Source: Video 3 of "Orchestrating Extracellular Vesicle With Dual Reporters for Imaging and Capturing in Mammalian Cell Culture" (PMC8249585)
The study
The authors fuse a membrane protein (viral VSVG or a truncated human CD63) to an outer 6xHis tag and an inner GFP, express the fusions in human 293T cells, and examine the extracellular vesicles (EVs) collected from the culture medium.

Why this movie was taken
It is one of three recordings (S1–S3) used to characterise isolated EVs in liquid: 6xHis-VSVG-GFP EVs, 6xHis-tCD63-GFP-Puro EVs and EVs from non-transfected cells. The file has no caption or label, so which of the three samples this is remains unsure. EVs came from serum-free medium, passed through a 0.22 µm filter and precipitated with ExoQuick-TC. The recording appears to be from the nanoparticle tracking instrument (NanoSight LM10, 405 nm laser). Single greyscale panel: brightness is scattered laser light, not GFP; no cells are filmed. Recordings were 60 s per sample, but this file's frame interval is not stated; no scale bar.

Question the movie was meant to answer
How do the particles in this EV preparation look and behave in suspension?

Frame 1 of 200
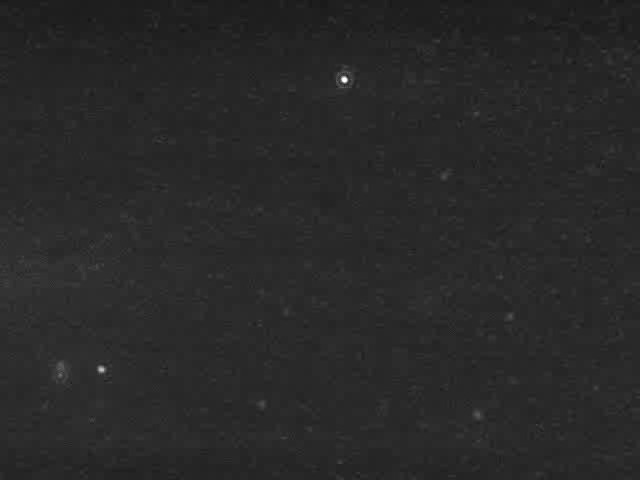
Extracellular vesicles are membrane sacs that 293T cells release by two main routes, known from other work: exosomes leave when CD63-rich multivesicular bodies fuse with the plasma membrane, and other vesicles bud straight from the cell surface, a process VSVG can promote. In the tagged samples, the fusion protein should span the vesicle membrane with His outside and GFP in the lumen, but scattered light cannot show this, nor whether this is a tagged or control preparation.

Freed from their cells, vesicles have no motor and should wander because water molecules strike them, smaller ones faster. The recording probes that diffusion, from which hydrodynamic size is calculated.

At this moment the suspension is dilute and its particles are separate: two scatter strongly, and perhaps half a dozen are faint. Scattering rises steeply with diameter, so the brightest is probably a large vesicle or a clump, though focal depth also matters; its ring is diffraction, not a membrane. The diffuse, uneven spot beside the second bright particle could be an out-of-focus particle or an aggregate. Polymer precipitation also brings down protein and can clump vesicles, so not every particle need be an EV. The smallest vesicles may scatter too little to see. One frame cannot yet show motion.

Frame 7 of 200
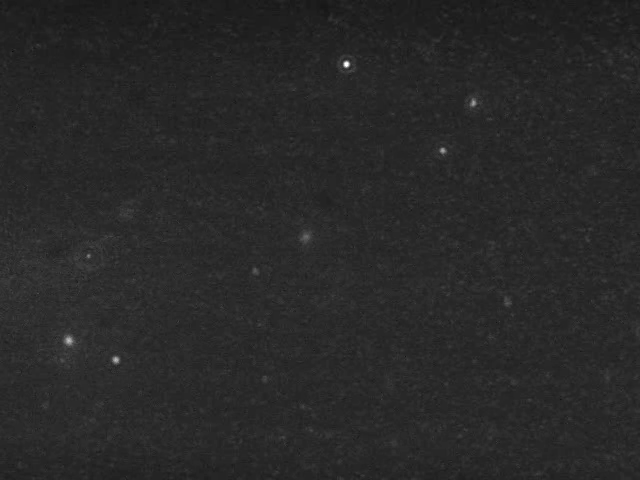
The particles now behave as passive bodies in liquid: each takes its own irregular path on top of a shared drift. Nearly all that can be followed shift toward the same edge of the field, including the brightest, so the fluid itself is probably creeping, perhaps by convection or residual flow. Their sideways steps differ in size and direction, and the second bright particle reverses slightly near the end, as expected from Brownian motion. Only this individual part reports hydrodynamic size, so drift must be subtracted.

The diffuse, uneven spot resolves into at least two particles that separate, one becoming brighter and the other fading. Overlap at different depths therefore explains it better than a firm aggregate, though a loose pair coming apart is possible.

Elsewhere, particles brighten or fade over a few frames, probably as they move through the focal and illuminated depth. More visible particles therefore need not mean vesicle formation or growth, and tagged and control samples remain indistinguishable.

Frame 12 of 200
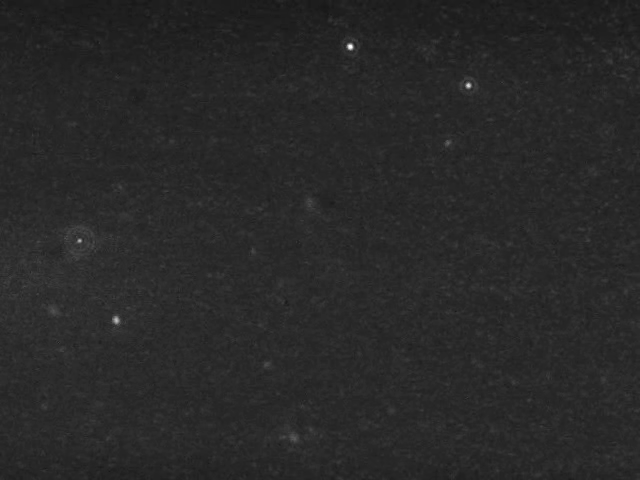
The suspended particles keep diffusing freely on top of the shared drift, and their scattered light changes as they travel. Those that can be followed still move toward the same edge but by unequal amounts: the brightest and its nearest bright neighbour advance almost together, while a particle on the opposite side covers roughly twice that distance and sidesteps on the way. Uneven flow and Brownian motion could both contribute, so a long step alone does not show that a particle is small.

That same particle dims sharply, then returns to full brightness on its path. The neighbour beside it fades within about a frame of it, while the two were nearly level along the flow, and bright particles elsewhere stay bright. Movement through the focal depth could do this to each separately, but a patch of weaker laser light that both were crossing is at least as plausible; the laser as a whole did not dim. A faint companion of the neighbour drifts farther from it, which argues against a rigid clump.

The bright neighbour near the top brightened abruptly within one frame, so momentary brightness is a weaker guide to size than I first suggested. Nothing here indicates fusion or rupture.

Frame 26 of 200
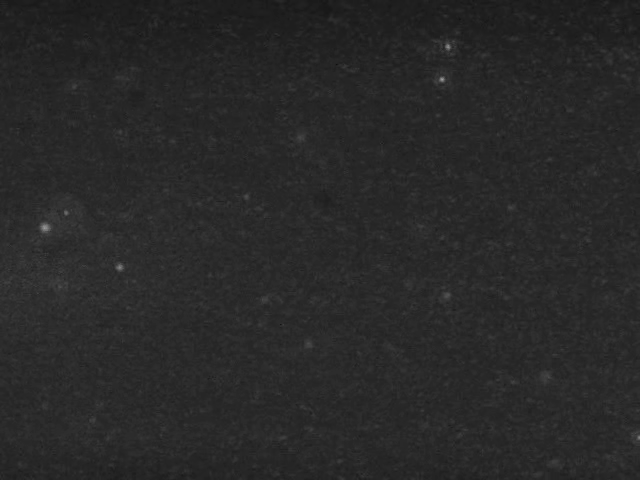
The particles still show passive diffusion plus drift, but some now flicker repeatedly rather than simply fading once. Of the two beside the ringed particle on one flank, the outer one goes from faint to bright three times, and its inner neighbour dims, almost vanishes and recovers, each staying near its drifting path. Their phases differ, so changing laser power is unlikely. Repeated recovery also makes a single passage through focus a poor explanation. Wandering in depth, uneven laser light along the path, or slow turning of a large irregular clump remain possible; a vesicle of ordinary size would turn far too fast to give such slow swings at ordinary video rates. The ringed particle stays visible while its halo slowly weakens.

The outer flickering particle travels roughly three times as far as the ringed one. Because the difference persists over many frames, unequal flow at different depths probably contributes alongside diffusion. It closes on the ringed particle, and a faint particle apparently catches up with the bright one near the top, but both pairs stay distinct, giving no evidence of sticking or fusion. Another bright particle fades toward the upper edge, so the visible population turns over by transport.

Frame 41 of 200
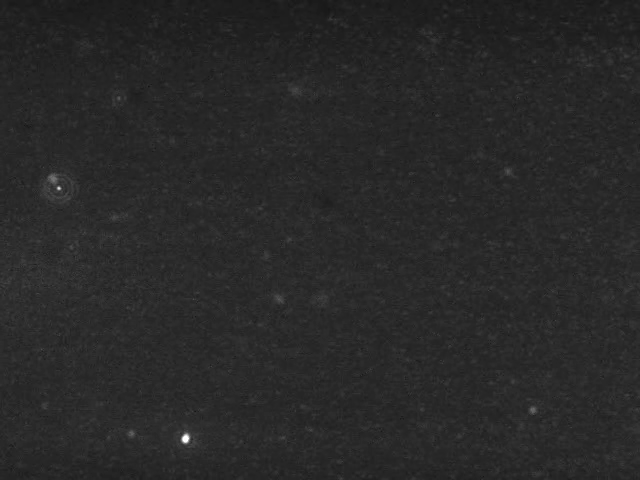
The vesicle suspension is still being carried along by the fluid while its particles diffuse individually. The outer flickering particle now overtakes the ringed one: they nearly overlap, then it lies ahead and dims as the ringed particle's rings strengthen. Different depths explain this better than contact, though they remain too close to rule out brief association. I treated the outer particle as unusually fast, but it moves about as far as its inner neighbour and several others; the ringed particle is the laggard, covering roughly half their distance. Probably it lies in slower fluid at another depth, so its lag should not be read as large size.

A new, very bright particle enters from the upstream edge and keeps pace with most of the others. It could be a large vesicle or a clump; filtration preceded precipitation, so clumps could have formed afterwards. Of the bright pair near the downstream edge, one approaches the edge as it fades and the other disappears before reaching it, probably by leaving the focal or illuminated depth. Transport, rather than vesicle birth or rupture, explains this turnover.

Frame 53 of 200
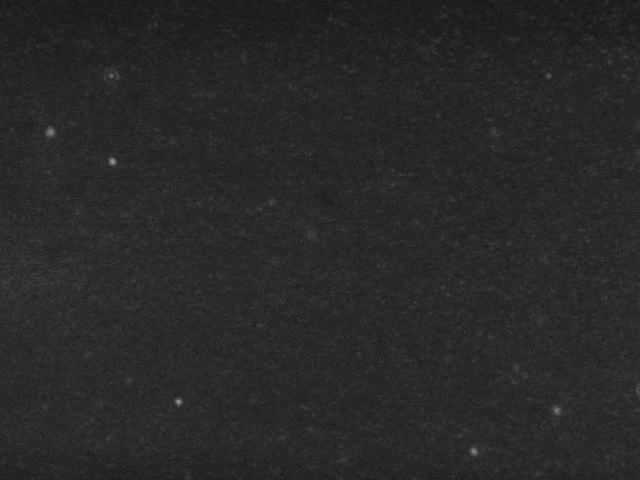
The suspended particles are still carried along while diffusing separately, and the crowded pair settles the contact question. The outer flickering particle draws clear of the ringed one, which advances only about a third as far, jitters and then loses its rings and fades to a bare trace of its core. They therefore shared a line of sight without lasting attachment. A second, fainter ringed particle also lags, covering less than half the flickering particle's distance. Rings suggest that both lie outside the sharpest focal plane, so slower fluid at their depth, perhaps nearer a chamber surface, becomes more likely, though two particles are weak evidence.

The very bright newcomer dims steadily across the second half of the interval as it drifts, without visible fragments. That smooth decline suggests that it is leaving the focal or best-lit region rather than rupturing. The outer particle and its inner neighbour keep dimming and recovering while staying on their paths, so uneven light or repeated changes of depth are better explanations for them than any loss of the vesicles. Other particles enter from upstream, renewing the sampled population.

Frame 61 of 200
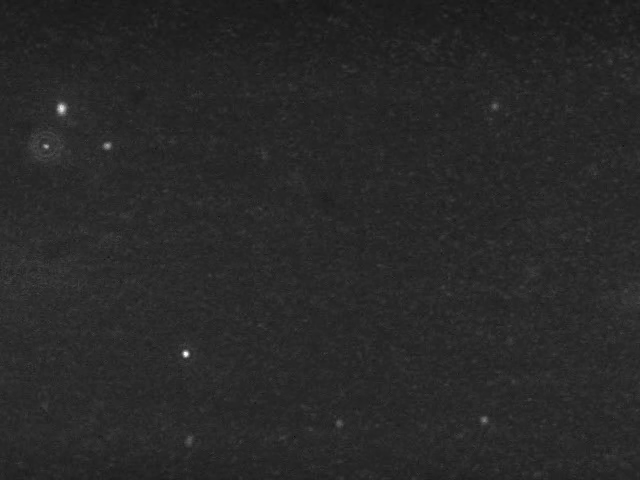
The suspended particles keep diffusing and drifting, and two that seemed to be leaving view recover. The very bright particle that entered from upstream, now alone behind the others, nearly disappears, returns within about two frames as bright as before, then partly dims, all along one continuous path. Its fading was therefore not a final departure. Growth or rupture of a vesicle would not reverse so quickly, so a change of depth, or passage through a strip of weaker laser light, is more likely.

In the downstream group, the second, fainter ringed particle fades out. The slower, stronger ringed one had shrunk to a bare core; it stays just detectable on its own path, then regains concentric rings of about their former width. The unchanged width argues against a large move in depth, so uneven light or a changing aspect of the particle is a better reading. Over these few frames it advances about as far as the flickering particle and farther than its inner neighbour, which barely progresses late on. Brownian steps can thus hide a lag over a short interval. The neighbours stay distinct, with no sign of aggregation.

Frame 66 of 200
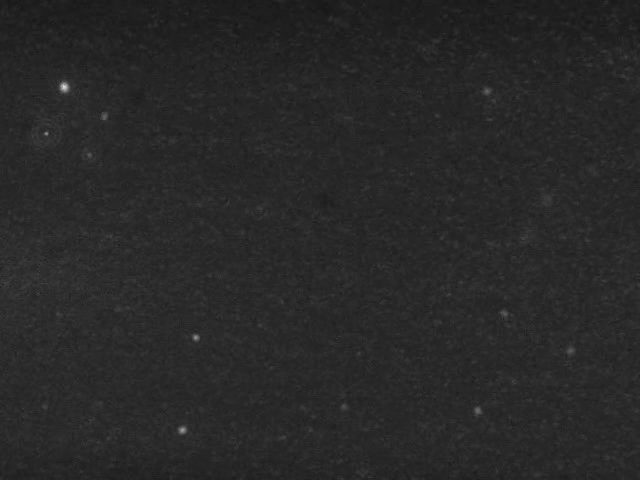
The particles continue to diffuse independently within the shared drift, and their relative speeds now reverse. The strong ringed particle holds almost still while its rings sharpen, then moves on as they weaken, ending with the shortest advance of its group; its two neighbours pull ahead. Its faster advance just before was therefore probably a short-term mix of Brownian steps and uneven flow, not a stable property.

Across the field, sideways steps go in both directions, which uniform flow alone would not produce.

One neighbour fades, is nearly lost for about a frame and reappears near its expected path. The lone bright particle dims while the one just upstream becomes brighter and more compact. These opposite changes fit separate movements in depth, or light that is uneven from place to place, rather than altered laser power.

Several faint particles strengthen away from any edge, including a small ringed one that had shown only as a trace behind the strong one. So the visible count rises without evidence of vesicle formation or fragmentation.

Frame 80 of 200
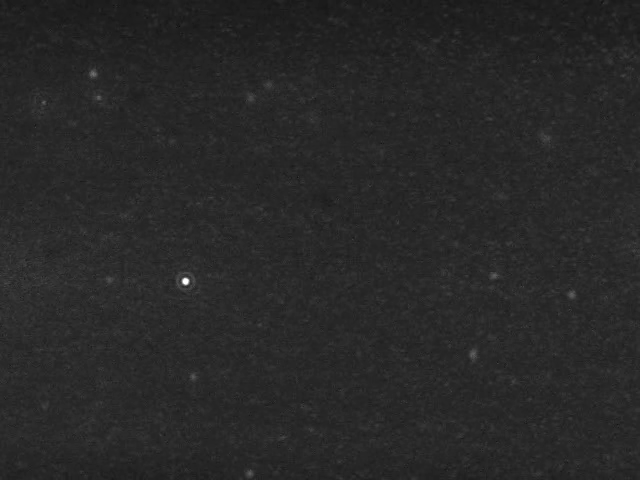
The vesicle preparation keeps drifting and diffusing, and the brightness of a particle now proves to depend partly on where it is. The lone particle flares, dims for several frames, then becomes the brightest object in the field within about two frames, all on one continuous path. Meanwhile the particle following it fades to nothing at the stretch where the lone one had nearly disappeared earlier, and begins to reappear just beyond it. Two particles dimming at one place at different times point to a fixed strip of weaker laser light, rather than to tumbling or coincidental changes of depth. Other flicker may still have those causes. The lone particle's new ring is diffraction.

Widely separated particles travel similar net distances, supporting a shared fluid drift, yet midway the lone one pauses and a downstream particle briefly steps backward, as random Brownian kicks can produce. The two ringed particles downstream differ almost twofold in advance, so rings alone do not predict speed. The fainter one gains on its sharper neighbour without joining it. The brightest member there fades before the edge while others emerge mid-field.

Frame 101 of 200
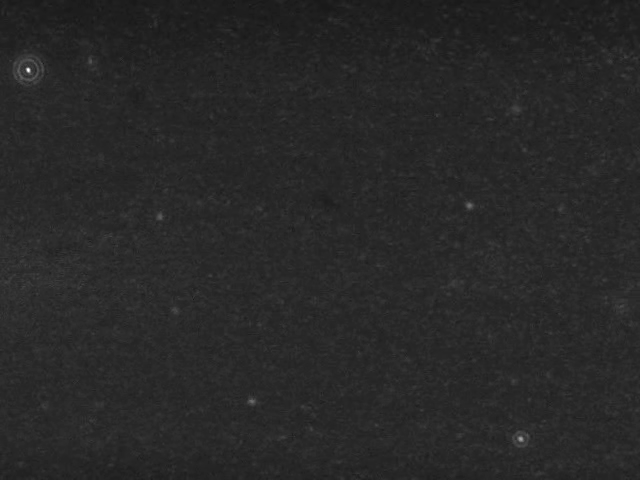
The suspension keeps drifting and diffusing, while its brightest scatterer flickers almost rhythmically. The lone particle stays brilliant briefly, drops to a faint spot, recovers strongly, then fades again, staying on one continuous path. Since the flares began to repeat, each has come about 12 frames after the last, during which the drift carries the particle a similar distance. A steady carry across fixed strips of stronger and weaker laser light would give such a rhythm; random wandering in depth or tumbling would not be expected to, though either may add to it. A vesicle that had burst would not be expected to recover.

The lone particle and two below it advance by nearly equal net distances, as a shared flow predicts, despite very different brightness. The two ringed particles near the downstream edge now cover only about half as much, and nearly the same as each other, so these two may share a slower layer. Yet a new ringed particle entering from upstream keeps roughly to the general drift, so rings alone do not identify that layer. The outer slow particle's rings stay similar in width as it weakens and brightens, so uneven light probably contributes there too.

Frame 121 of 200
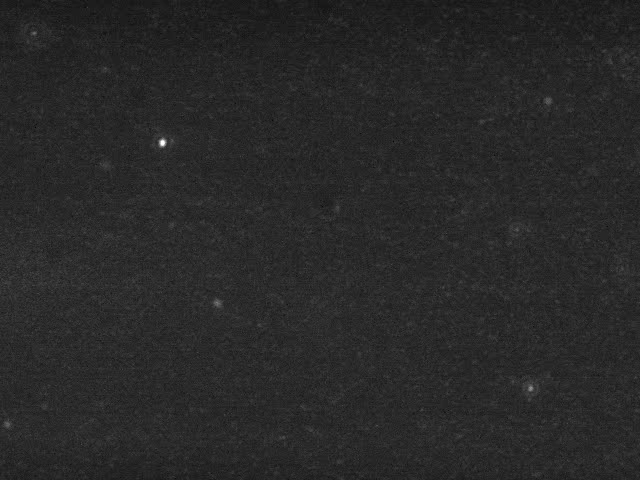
The particles still drift and diffuse, and the lone scatterer keeps cycling without visible loss of material: it turns brilliant, dims for a stretch, then builds back to full brightness on one continuous path, again about 12 frames from flare to flare. Far behind it, another compact particle dims and recovers at nearly the level along the flow where the lone one and its follower had each dimmed. That makes fixed strips of weaker laser light the best explanation for much of this flicker. Tumbling is a poor alternative: in water, a vesicle 100–200 nm across should reorient within milliseconds, so at ordinary video rate swings this long would need a much larger or elongated clump. Wandering in depth remains possible.

The slow ringed particle near the downstream edge again advances only about half as far as the lone one, supporting slower fluid at its depth, and its core weakens late. The upstream ringed particle fades to a smudge, then recovers, now covering roughly two-thirds of the lone one's distance. A fainter particle well below the lone one outruns it and sidesteps, as drift plus Brownian motion would produce. No pair visibly joins.

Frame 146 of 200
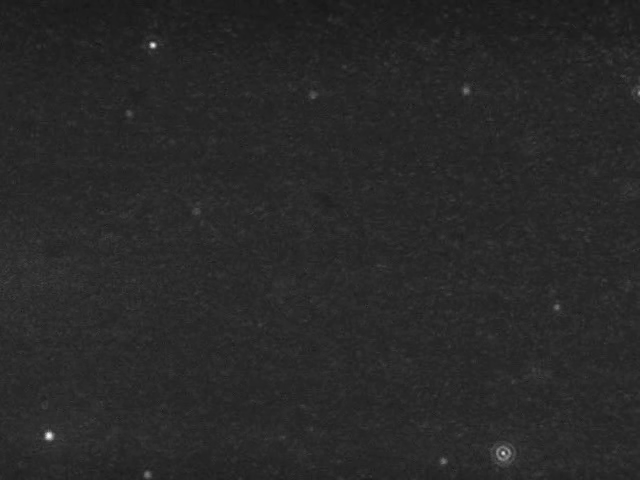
The suspended particles keep drifting and diffusing, and a strong scatterer far from focus shows itself mid-field. It appears as a broad glow with no sharp core, flares three times, nearly disappearing between flares, and moves with the flow slightly faster than the lone particle. It is probably a large vesicle or clump outside the focal layer; each return argues against rupture, and its regular cycling could come from uneven laser light.

The lone scatterer dims to a smudge, recovers, turns brilliant with a diffraction ring and then weakens, its advance slowing late while a mid-field particle downstream keeps its pace. Slower fluid at another depth or Brownian steps could explain that.

The slow ringed particle near the downstream edge fades out before reaching that edge. Another, strongly ringed, enters upstream and advances only about 40% as far as the lone particle over the same frames. The earlier upstream ringed particle, now mostly compact, stays only slightly slower than the drift; its own change of pace is within Brownian scatter, so it says little about depth.

A bright compact particle also enters from upstream, outpacing the lone one, so brightness does not imply slow transport. No pair joins or splits, and sample identity remains unresolved.

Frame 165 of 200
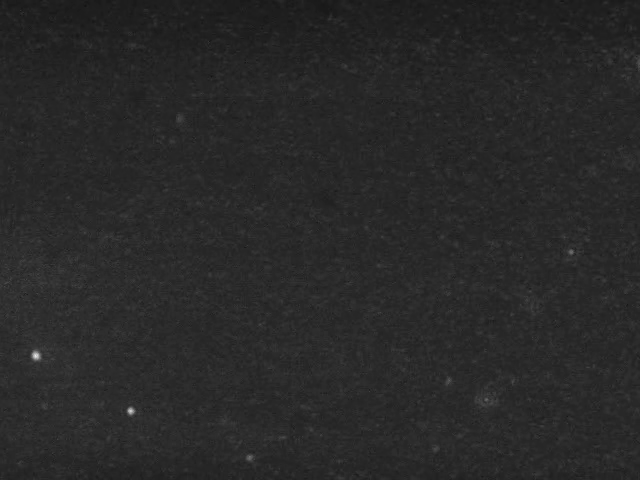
The drifting particles keep exchanging with other depths, and the downstream half of the field nearly empties. Its brightest member drops to a faint spot before reaching the edge, and others near it fade in mid-field. Fewer visible particles therefore need not mean that vesicles have been lost, since a dilute suspension gives an uneven count at any moment.

Two bright particles near the upstream edge change in opposite order. The compact newcomer dims to a smudge and recovers, while the one behind it flares and then partly dims. That again excludes laser power and suggests separate movements in depth or irregular particles. The newcomer barely advances late, as it regains brightness, so my suggested link between fading and slowing is not general.

The strongly ringed particle almost disappears, then returns with weak rings on a consistent path, covering about two-thirds of its compact neighbour's distance. The gap is smaller than before, but still fits slower fluid at its depth. No pair joins.

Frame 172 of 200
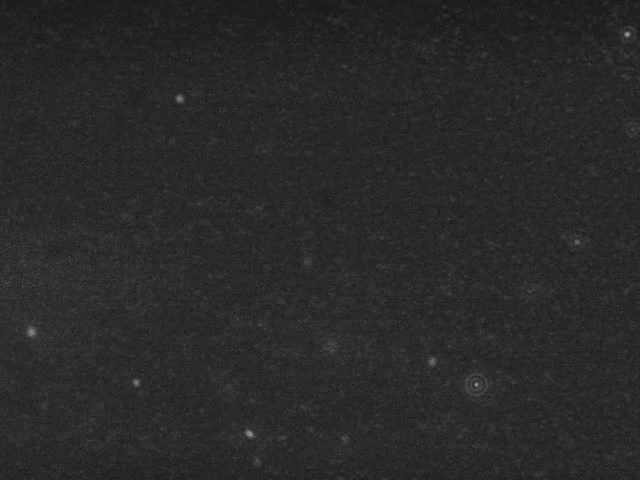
The suspension keeps drifting, and particles from other depths and from one flank repopulate the downstream half, so its near-emptiness was only a chance low count. There a faint particle gradually strengthens along its path, while a bright ringed one moves in from the flank, stepping sideways as it follows the drift. Mid-field, a small diffuse patch with no sharp core also strengthens, probably another particle far from focus.

Upstream, the compact particle dims to almost nothing, then recovers on a consistent path, while the particle just behind it brightens. That one now often looks slightly elongated, as a clump or two overlapping vesicles might, but motion blur could do the same.

The ringed particle on the other upstream flank covers about two-thirds of its compact neighbours' distance, but unevenly: it advances first, then nearly stalls. Its rings meanwhile strengthen, weaken and return at similar width. A large depth change should alter ring width, so uneven illumination or changing orientation may contribute. A second, fainter ringed particle lags even more, supporting slower fluid at some depths, though Brownian steps add scatter. No pair joins.

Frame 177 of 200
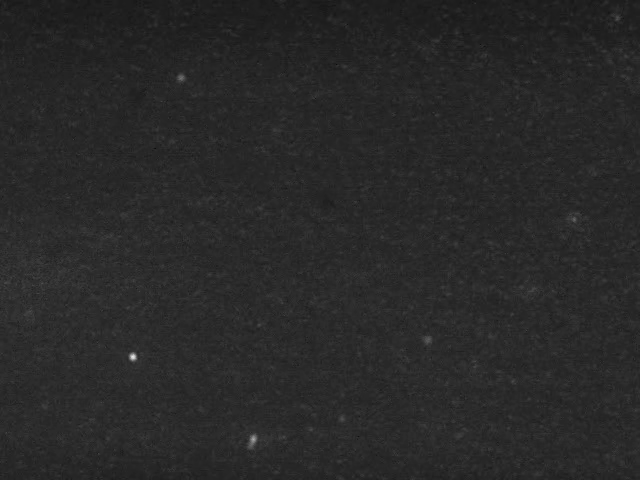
The suspension keeps diffusing and drifting, and two particles near the upstream edge now meet by moving unequally. The leader makes no net headway, even slipping back slightly, while its partner follows the flow and closes the gap until they look like one elongated spot. A Brownian run against the drift, or a move into slower fluid, could hold the leader back. This could be vesicles sticking together or simple overlap at different depths. Earlier close pairs separated, so overlap is the safer reading until they either part or travel together. The leader's earlier elongation cannot be explained by this partner, which was then clearly separate.

The strongly ringed particle flares briefly, barely advances and within about two frames drops to a trace of itself, which stays just visible farther along its path. Its loss of light is therefore a dimming, not a departure; weaker illumination, a change of depth or the turning of an irregular particle could each cause it. A fainter ringed particle nearer the flank keeps pace with the compact ones, so rings again do not predict slowness. Several other particles fade while the leading compact one brightens strongly, which argues against a change in laser power.

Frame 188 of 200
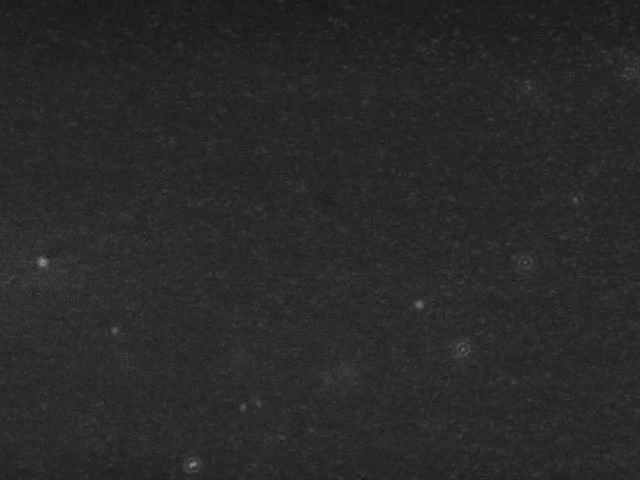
The suspension keeps drifting and diffusing, and the close pair near the upstream edge argues against sticking. Its members first lie side by side, then overlap as one elongated spot for about two frames, then resolve into two. One takes the lead but nearly stalls, and by the end its partner has edged slightly ahead. The changing gap and order fit two independently diffusing particles that briefly overlapped, rather than a firm clump, although they remain neighbours.

The compact particle ahead of them fades smoothly while following the flow, whereas another on the same flank brightens, nearly vanishes and returns. A sideways shift on its return means replacement cannot be excluded.

The strongly ringed particle regains its rings on the path where it had dimmed, so this is a recovery rather than an arrival from another depth. It then holds still for several frames, nearly disappears and returns, advancing only about half as far as its compact neighbour. A second ringed particle nearby covers most of the normal distance, so rings alone still do not predict speed. A bright ringed newcomer upstream develops an elongated core; this could be an irregular clump, overlap or motion blur.

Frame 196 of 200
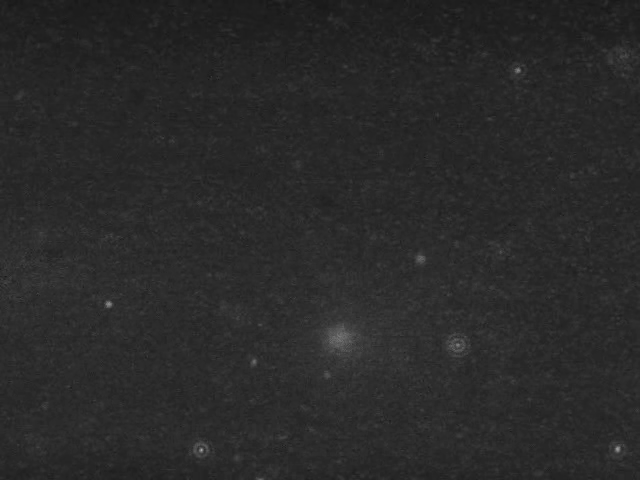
The suspension keeps drifting and diffusing, and a strong scatterer now reveals itself out of focus. A faint mid-field smudge brightens unevenly, surging at the end into a broad glow with no sharp core or rings, while moving about as far as the compact particles. It is probably a large vesicle or clump far from focus, perhaps on the opposite side from the ringed ones, since aberration can give rings on one side and smooth blur on the other. A bursting vesicle is a poorer explanation, because no compact particle preceded it.

The four established ringed particles advance only from almost nothing to about two-thirds as far as the compact ones, supporting slower fluid at their depth.

A compact particle vanishes for several frames, then one appears farther along its expected path, though replacement is possible. On one flank, one particle fades out as its upstream neighbour flares and then dims. The close pair drops from view and only one member clearly returns, so its separation cannot be followed further.

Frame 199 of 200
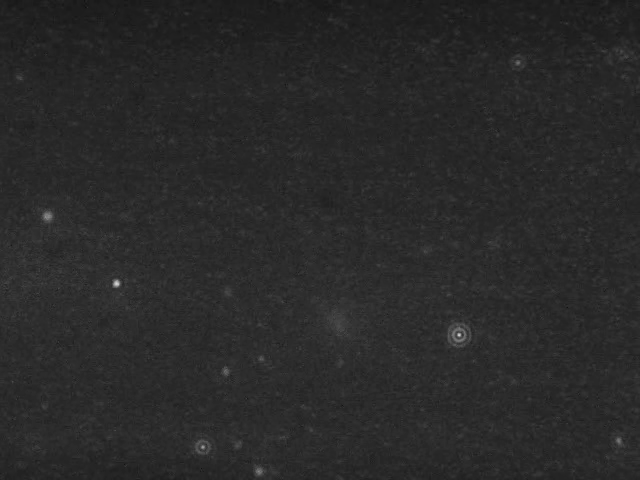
The suspended particles keep drifting and diffusing, and the broad glow now fades over three frames while following the flow. It stays diffuse and leaves no sharp core or visible fragments, so an out-of-focus vesicle or clump losing illumination, turning or moving deeper fits better than rupture.

The mid-field ringed particle instead becomes much brighter, yet its rings keep nearly the same width. A large depth change would alter them, so orientation or uneven illumination probably dominates here. The ringed particle on one flank barely advances, supporting slower fluid at some depths. A compact particle, however, slips back against the flow before moving on, showing that Brownian steps can rival the drift over a few frames.

New particles emerge mid-field and one enters from upstream, so the sample is still turning over. The movie thus shows a dilute, mostly separate suspension with no confirmed fusion or lasting aggregation; vesicle identity, tagging and absolute size remain unresolved.

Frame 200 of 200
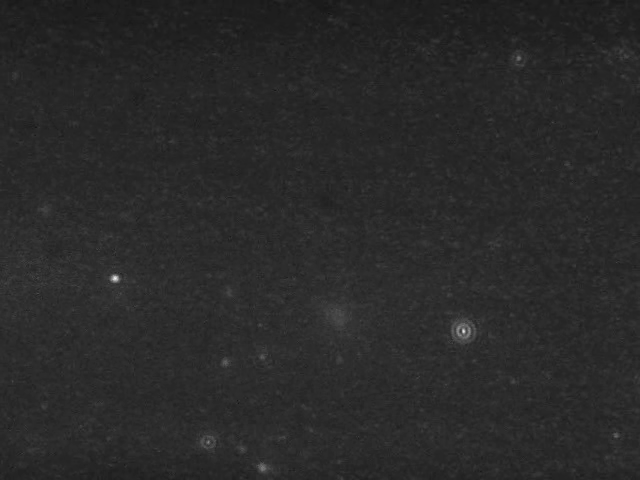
The particles are still carried by the shared flow while water molecules knock each one separately. Nearly every particle that can be followed advances in the same direction, but their sideways steps go both ways and their advances range several-fold. The ringed particles now move about as far as several compact ones, so one frame neither adds to nor overturns the case for slower fluid at some depths.

One compact particle on the upstream-to-downstream path near one flank drops from bright to a faint smudge, while its close neighbour stays bright. Altered laser power is therefore unlikely; a move in depth or turning of an irregular particle is probable, and the movie ends before recovery could be tested. The broad glow persists and drifts on, so its fading was not a final disappearance. The brightest ringed particle's core looks slightly stretched, probably from motion blur, though an irregular clump is possible. No pair joins, and sample identity remains unresolved.

